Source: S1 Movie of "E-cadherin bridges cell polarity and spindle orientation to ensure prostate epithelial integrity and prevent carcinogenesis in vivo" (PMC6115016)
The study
The authors study the adherens junction protein E-cadherin in prostate epithelium, using a prostate-specific knockout mouse and RWPE-1, an immortalized human prostate epithelial cell line, and examine cell polarity and the direction of cell division.

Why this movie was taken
It follows mitotic spindles live in RWPE-1 cells. H2B-RFP (red) marks chromosomes and α-tubulin-GFP (green) marks spindles; overlap can look yellow. Cells sit on a Retronectin-coated glass-bottom dish. Confocal z-stacks were taken every 6-7 min and are shown as 3D renderings in a box with X, Y and Z axes in µm; Z is height, so the dish is presumably towards the bottom of the box. The experiment compared control cells with E-cadherin shRNA knockdown cells. The box and axis ranges differ between the first and last frames, so the file probably joins separate recordings; which condition each shows is not labelled. No clock is visible in the frames supplied. The coloured bar and arrow at lower right are not explained.

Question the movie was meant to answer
How is the mitotic spindle oriented relative to the dish as each cell divides?

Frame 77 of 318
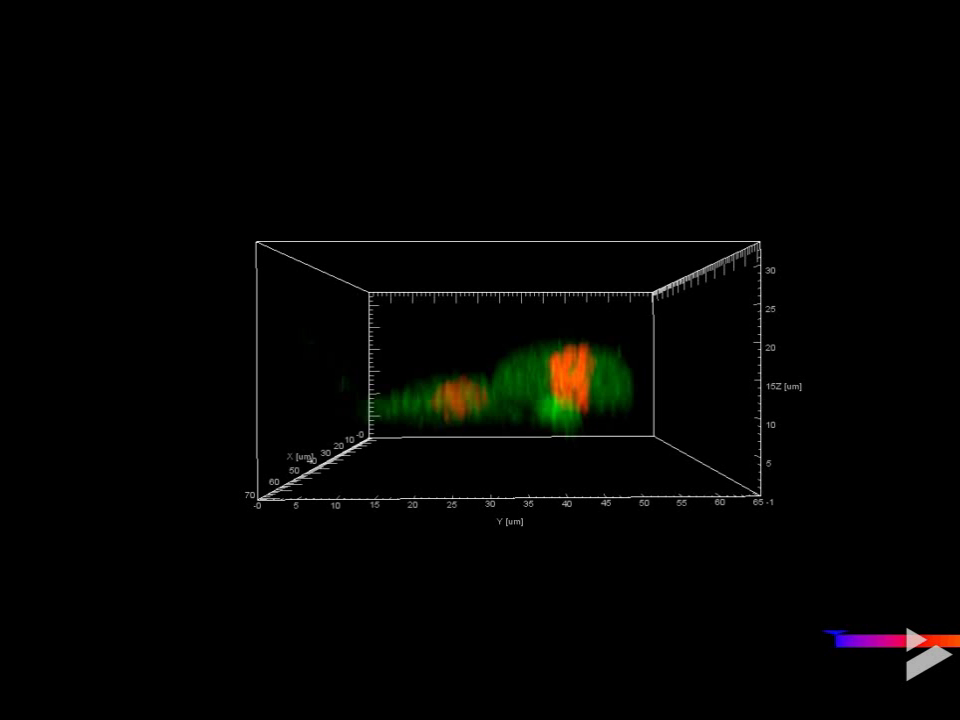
These RWPE-1 prostate epithelial cells report chromosomes through H2B-RFP and microtubules through α-tubulin-GFP. At mitosis, an epithelial cell normally rounds up, condenses its chromosomes and builds a bipolar spindle, whose axis sets where the daughters will lie. In other epithelia, cortical LGN and NuMA recruit dynein to pull on astral microtubules, and E-cadherin binds LGN and so helps place them at cell contacts (PMC5216124). A spindle parallel to the dish keeps both daughters in the layer, whereas a tilted one places one daughter above the other. An opening title card, "Horizontal Cell Division", names the outcome to expect here but not whether E-cadherin was knocked down.

The taller, domed cell is in mitosis, probably late prometaphase or metaphase: its H2B is compacted into a bright, upright band, while its flatter neighbour has a dimmer, rounded nucleus typical of interphase. An upright plate seen edge-on predicts a spindle roughly parallel to the dish, as the card says. Tubulin, however, is brightest at the base of the band, with no clear pole on either side. That focus could be a low spindle pole, implying incomplete alignment, or microtubules of another cell along the line of sight. Separation of the chromatids should settle it.

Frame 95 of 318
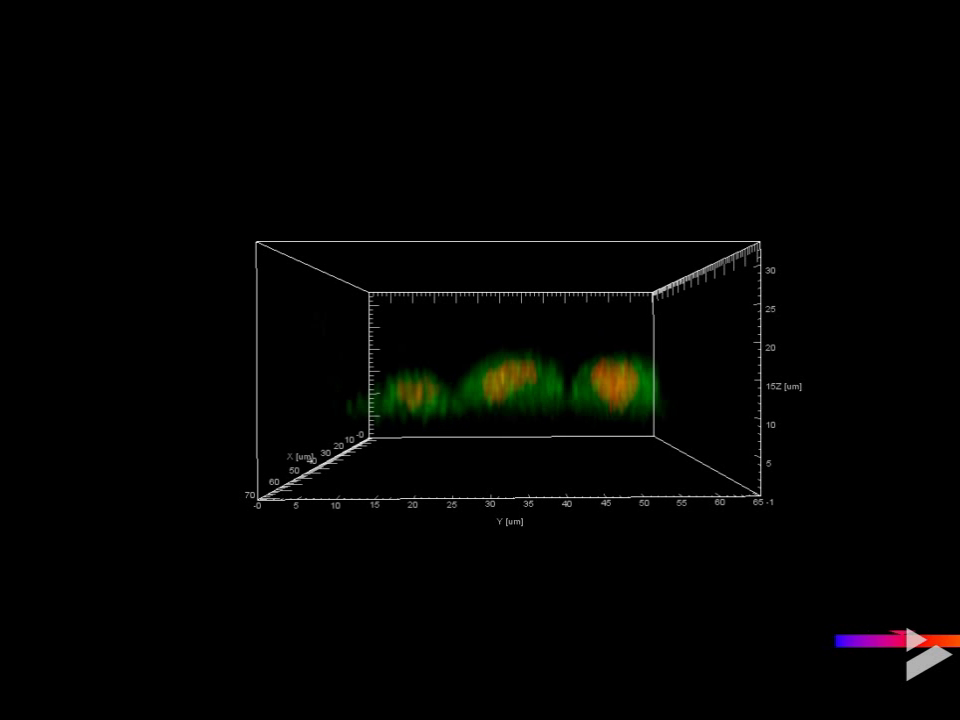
The mitotic cell has completed a planar division, leaving its daughters side by side at similar heights above the dish. It first rounded up further while its last chromosomes congressed: small H2B bulges on both flanks of the band disappeared, leaving a thin, upright metaphase plate that stayed within about 5° of vertical. The sister chromatids then separated within one 6-7 min z-stack interval, four stacks (24-28 min) after the cell was first seen, into two compact masses at least 10 µm apart, almost entirely sideways. Anaphase onset normally follows separase cutting cohesin, and the spindle midzone then places the furrow between the masses. One stack later a cleft divides the daughters, which are lower and spreading, while their broader, dimmer H2B indicates decondensing chromatin and re-forming nuclei.

The basal tubulin focus shrank and disappeared before anaphase, so it was probably not a low pole of a tilted spindle. Tubulin is too diffuse to show the spindle directly; its near-parallel axis is inferred from the chromosomes and agrees with the "Horizontal" card. Planar division would suit intact E-cadherin cues, but one cell cannot reveal its condition.

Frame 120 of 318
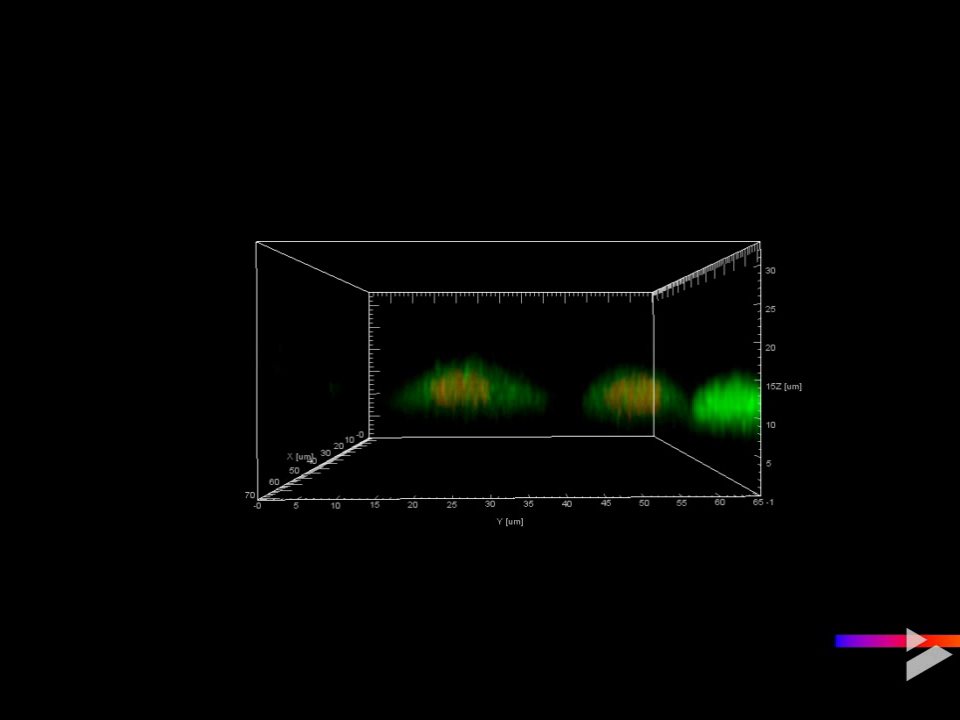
The cells have left mitosis and are settling back into interphase as a flat layer. The two on either side of the cleft, probably the daughters, lose their post-mitotic rounding: their domes lower and spread into long-skirted mounds, and H2B becomes dimmer and broader, in horizontal ovals. This fits chromatin decondensation and renewed adhesion to the Retronectin, with returning interphase microtubules and actin-driven spreading probably reshaping the cells. They drift apart early, widening the cleft to a clear gap, then largely hold position. No lasting contact is visible here, although contact out of view is possible. Both nuclei stay at similar heights, supporting a planar outcome.

The third cell's nucleus is no longer distinguishable; it may have moved behind a neighbour, so the left-hand daughter's identity is less certain.

Finally, a cell with very strong tubulin-GFP appears beside the right-hand daughter, cut off by the volume's edge. It probably migrated in and expresses more reporter; without visible H2B, its brightness alone does not indicate mitosis.

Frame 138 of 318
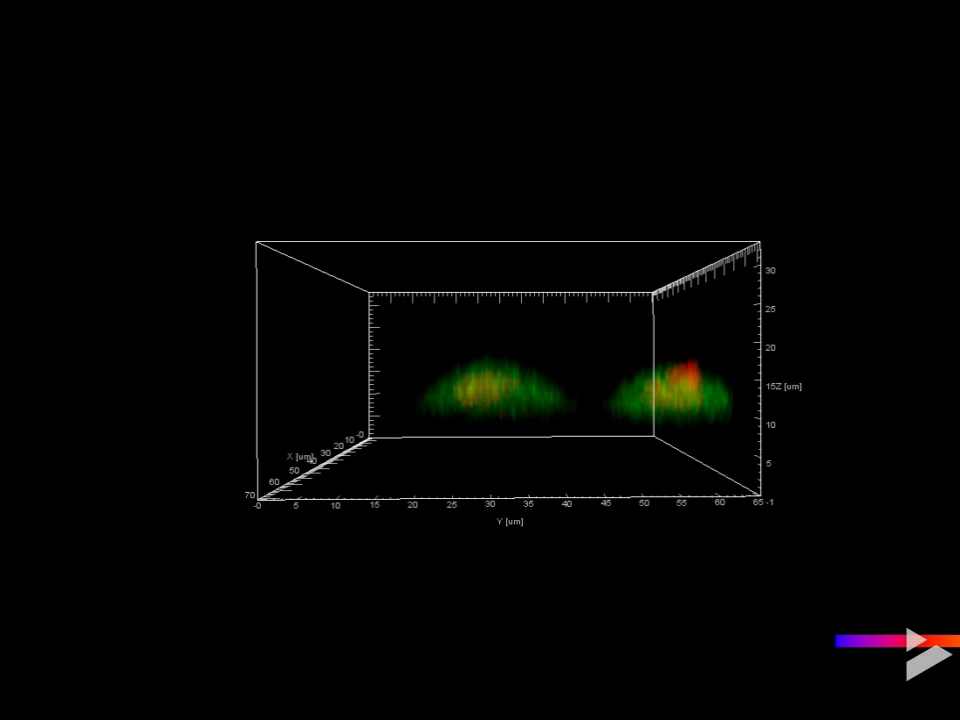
The two presumed daughters remain in interphase: each keeps a dim, horizontally oval H2B nucleus inside a low mound of diffuse tubulin, with no rounding or spindle. Both shift about 3 µm the same way and stay separated by a gap, which could be shared migration or stage drift. The tubulin-rich cell first presses up to, or overlaps, the right-hand daughter, then leaves the volume much faster than that common shift. This supports active migration and suggests that any contact was not stably held. The right-hand daughter's full outline is exposed again, but both its margins have moved together, so it has mostly been displaced rather than spread into the vacated space.

Late on, a bright H2B body with little tubulin appears over this daughter's upper edge, first as a narrow sliver. Its outer side is cut straight at the same place in two successive stacks while its inner side advances about 2 µm. A nucleus crossing the side face of the imaged volume would look like this, so it is probably another cell's nucleus moving into view; a dying cell's chromatin is less likely but not excluded. The daughter's own nucleus persists beneath it, so this is not its chromosomes condensing for mitosis.

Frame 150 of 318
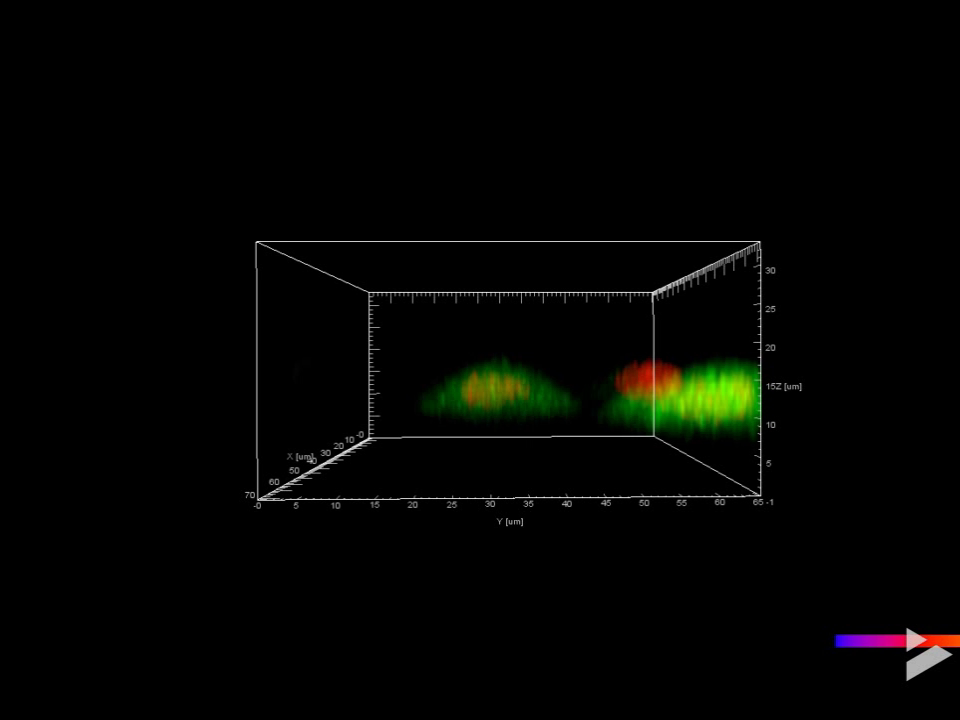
Two neighbouring cells move in beside or across the right-hand daughter while the left-hand one stays a quiet interphase mound. A tubulin-rich cell, probably the one that left earlier, comes back into the volume: a thin, low sheet appears first, then a thick cell body overlapping the daughter. That order fits crawling, with an adherent leading edge spreading over the Retronectin ahead of the body. By the end, broad, diffuse H2B lies within its tubulin, suggesting an interphase nucleus, although the daughter's nucleus, now hard to separate, could contribute.

The bright H2B body finishes entering the volume rather than growing: its outer side stays cut straight at one place while its inner side advances about 2 µm per stack, and then the whole smooth, nucleus-sized oval comes free and slides on toward the gap. This favours an intact nucleus of a migrating, low-tubulin-GFP cell and makes a dying cell unlikely. It meets the side of the volume deeper than the tubulin-rich cell does, so these cells are at different depths; their overlap need not be contact, nor the nucleus's higher position stacking. No spindle or chromosome plate forms, so this crowding tells us nothing new about division orientation.

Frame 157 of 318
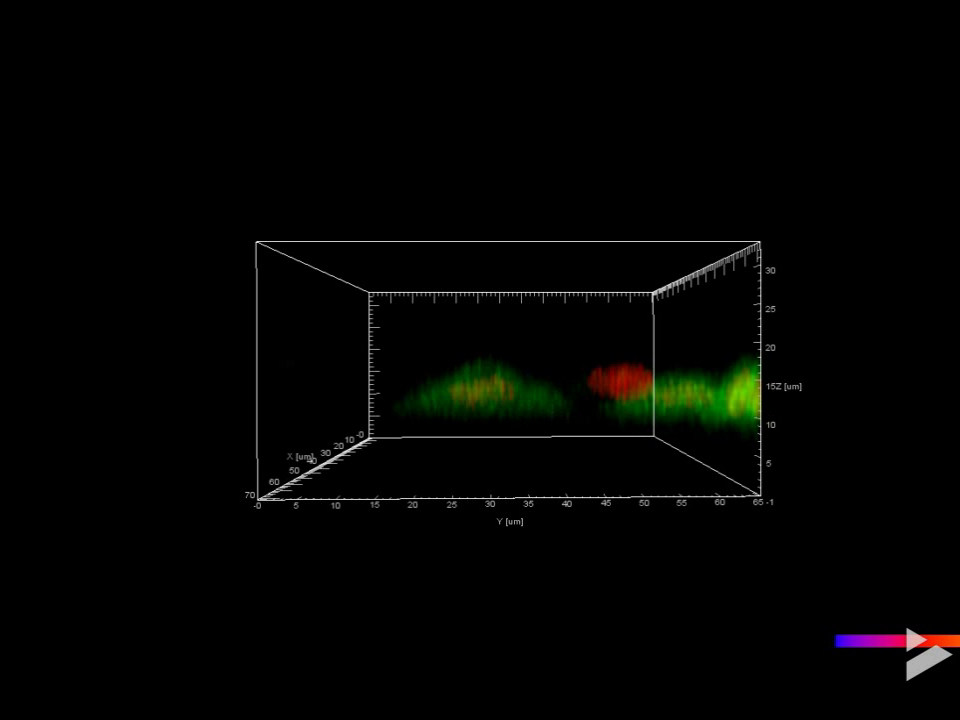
The tubulin-rich cell withdraws from the right-hand daughter, so their contact or overlap was again brief. It barely moves at first, then recedes quickly, within one 6-7 min stack, until only its margin remains in the volume. The daughter is left as a low mound with its own dim, oval H2B nucleus. H2B also persists within the departing cell, which supports each having a separate interphase nucleus and settles most of the earlier uncertainty. Repeated approach and retreat probably reflects crawling driven by actin protrusion and adhesion turnover, without a stable cell junction; this alone cannot reveal E-cadherin status.

The H2B-bright nucleus slides a few micrometres further toward the gap, keeping its smooth oval shape. Its steady travel, with faint tubulin ahead of it, further favours a live, migrating cell with low tubulin-GFP. Meanwhile the left-hand daughter edges away from the gap: its leading skirt advances about 2 µm and its rear follows by about 1 µm, so it is probably crawling with only slight spreading. Its lower, fainter look at the end is not firm evidence of flattening, because its tubulin and H2B both dim together. No cell rounds up or forms a spindle.

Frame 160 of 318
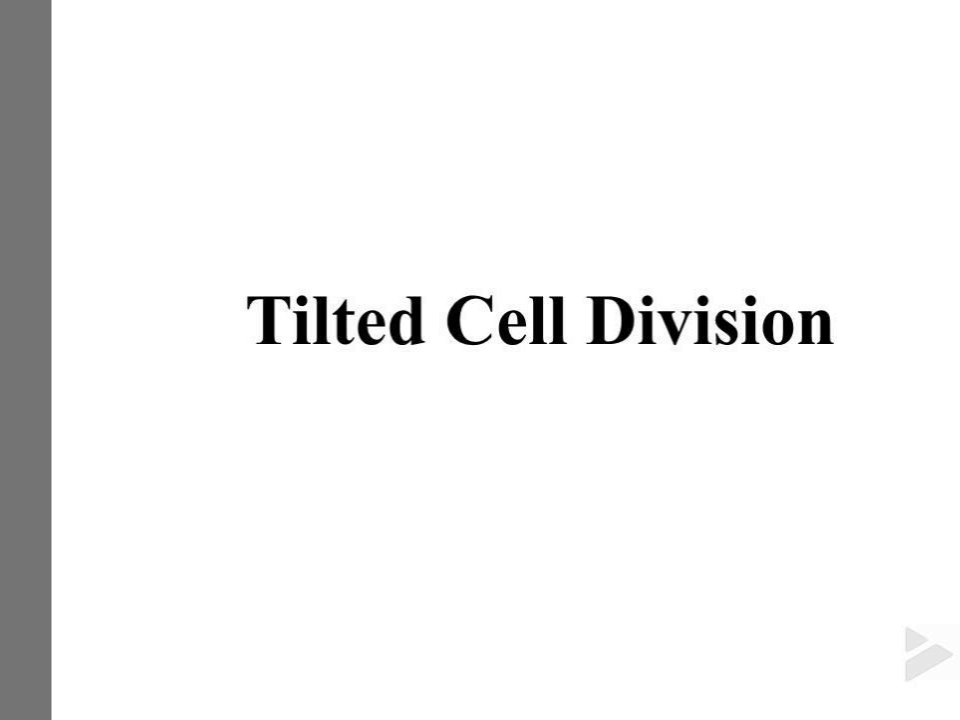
No cells are visible now: the first recording has ended with its presumed daughters side by side in interphase, and a title card announces "Tilted Cell Division". The next cells are therefore probably a separate example, not later stages of these ones. The card pairs with the opening "Horizontal Cell Division" card, so the authors sort the two recordings by division axis, and the first division's sideways chromatid separation matched its label. Both cards name a division outcome, not a condition, so they do not tell us whether E-cadherin was knocked down.

In a tilted division, the spindle axis lies at an angle to the dish, so the H2B plate should lean and anaphase should carry one chromatid set higher than the other. Weakened or misplaced cortical pulling on astral microtubules could cause this; in cultured epithelial cells E-cadherin recruits LGN and NuMA to contacts, and cells lacking E-cadherin contacts can orient their spindles at random (PMC5216124). The higher daughter might then sit partly over its sister, or settle back onto the dish. None of this has been shown yet.

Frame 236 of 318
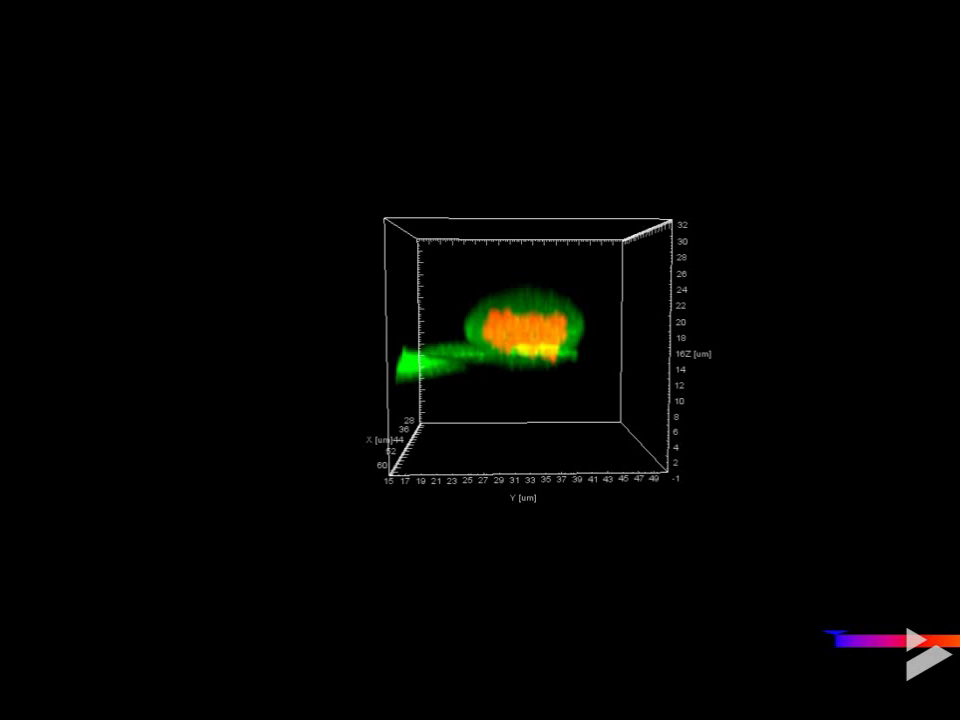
A different RWPE-1 cell appears to be entering mitosis, probably in late prophase or prometaphase. Its H2B forms a bright block with a ragged, lumpy outline, unlike the smooth, dim interphase nuclei seen earlier, which suggests condensed chromosomes not yet gathered into a thin plate. The cell body is a thick, partly rounded dome, consistent with mitotic rounding by rising cortical tension and loosened adhesion, although the rounding itself was not seen here.

The tilt promised by the title is not visible yet. The chromosome mass is about 11 µm wide and lower than it is wide, so it could be an unaligned cluster, a plate facing the viewer (planar spindle), or a plate lying flat (upright spindle).

Tubulin shows no paired poles. The strong tubulin at the chromosomes' base lines up with a low, thin process reaching in from the side, so it is probably a neighbour's extension beneath or in front of the cell rather than a spindle pole. Anaphase direction should decide.

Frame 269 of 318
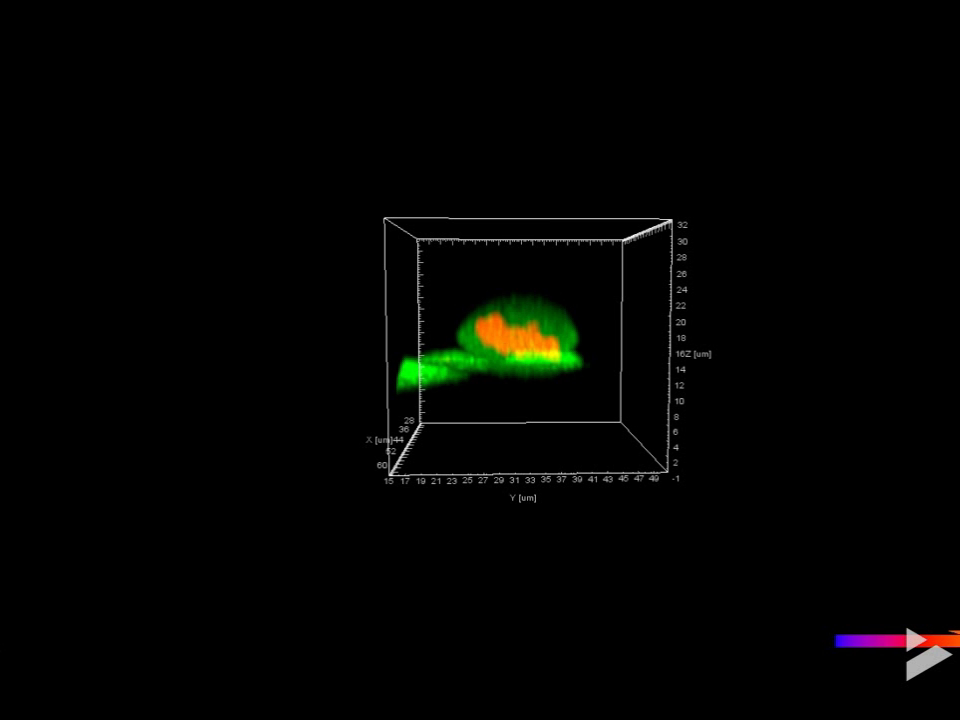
The cell is still held before anaphase, about six z-stacks (36-42 min) after it was first seen, while its chromosomes gather into a narrower, leaning band, probably a metaphase plate forming on a tilted spindle. The H2B mass first tips, partly levels, then tips again and thins from about 5 to 4 µm. It ends higher on the side where the neighbour's process enters and lower on the far side. This rocking probably reflects uneven motor and cortical pulling on a spindle not yet stably anchored. The H2B stays in one mass, and the spindle checkpoint normally delays separation until all kinetochores are attached.

If this band is a plate seen nearly edge-on, its lean of roughly 15-20° from the dish predicts a steep spindle, sending one chromatid set up and away from the neighbour's process and the other down toward it. That is only a provisional forecast: in fly wing epithelium, spindle angles vary widely until anaphase (PMC4958339). Tubulin shows no poles to confirm it. The basal tubulin stays flat, brightens and reaches slightly further past the rounded body while the chromosomes rock, further favouring a low neighbouring extension over a spindle pole.

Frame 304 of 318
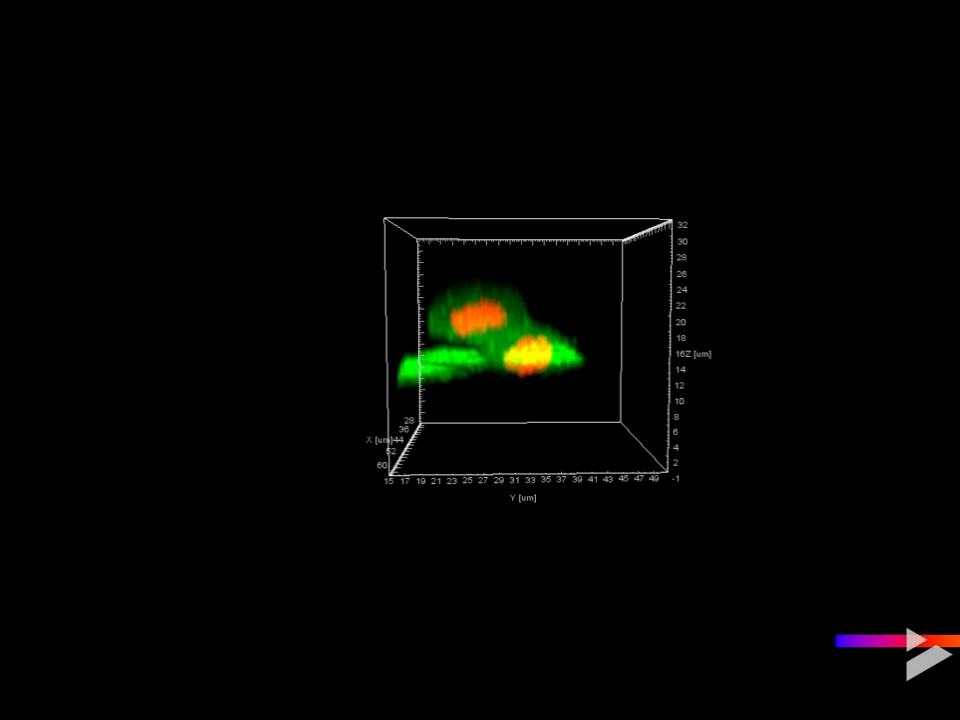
The cell has now divided at a tilt, leaving one chromatid set higher than the other. Over four z-stacks (24-28 min) the plate levelled and then leaned about as far the opposite way, from roughly 15° one way to 15° the other, as if cortical and motor forces kept turning an unanchored spindle. Anaphase followed within one further stack, 72-84 min after this cell was first seen with condensed chromosomes, so its spindle checkpoint was probably satisfied late. Two compact H2B masses lie at least 8 µm apart along an axis about 35-40° from the dish in this view. The higher set moved over the neighbour's process and the lower one away from it, opposite to the earlier forecast, because the plate reversed its lean before separation.

The last plate predicted a steeper spindle, near 75°, so the axis probably rotated during or after anaphase, perhaps as the elongating spindle met the low roof of the cell. Any separation in depth would make the true tilt shallower than it appears. A narrowing between the domed upper daughter and the lower, flatter one suggests cytokinesis is under way. The lower H2B spans the whole height of the strong basal tubulin, so that band probably lies in front of or behind it rather than wholly beneath. The tilt fits weakened orientation cues, but E-cadherin status remains unlabelled.

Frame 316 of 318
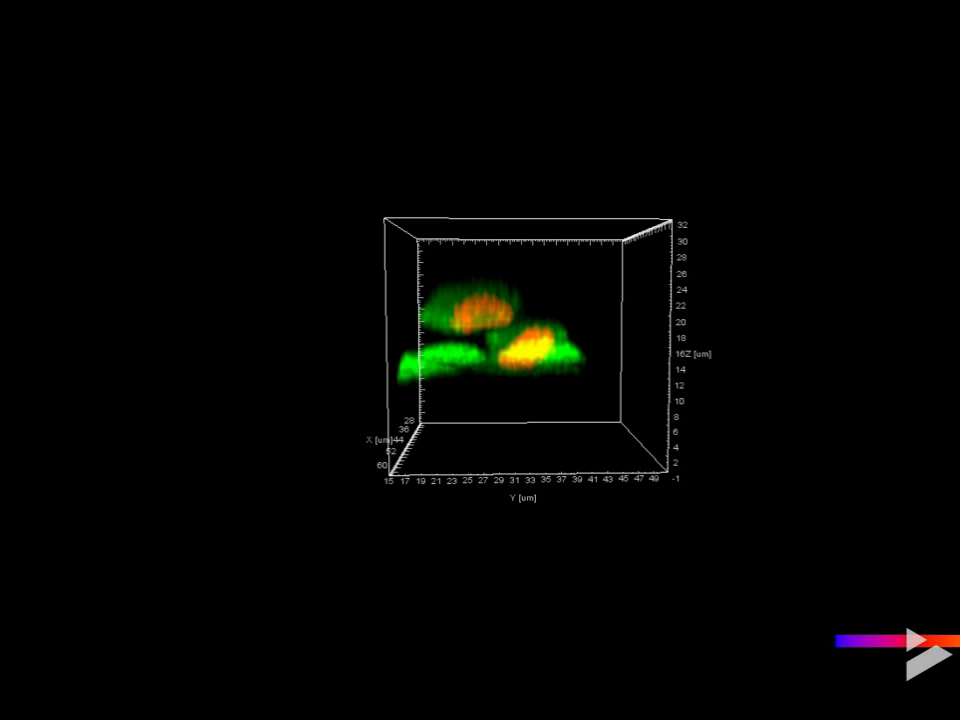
The tilted division now leaves two distinct daughters at different heights, and the upper one has not settled onto the dish 12-14 min after anaphase was first seen. Cytokinesis progresses: the broad connection between them first narrows to a thin, tubulin-containing neck, probably the constricting furrow or intercellular bridge, and a cleft then separates most of the two bodies. Abscission cannot be judged, because a fine midbody link could be too dim to see. The upper daughter briefly lifts by 2-3 µm, then drops back about 2 µm, perhaps through rounding and recoil as the furrow closes. The H2B axis therefore steepens to about 53° before returning to about 36° in this view, close to where it began.

H2B in the upper daughter becomes dimmer and slightly broader, fitting chromatin decondensation. The lower daughter's H2B elongates, and its mound stays low and probably adherent. The strong basal tubulin keeps its shape and brightness, further favouring a neighbour's interphase microtubules over this cell's spindle; only the dimmer tubulin between it and the side process falls away late, as the lower daughter's body narrows there. The contrast with the first, planar division is clear and matches the title cards, but neither condition is labelled, so these two cells alone cannot attribute it to E-cadherin loss.

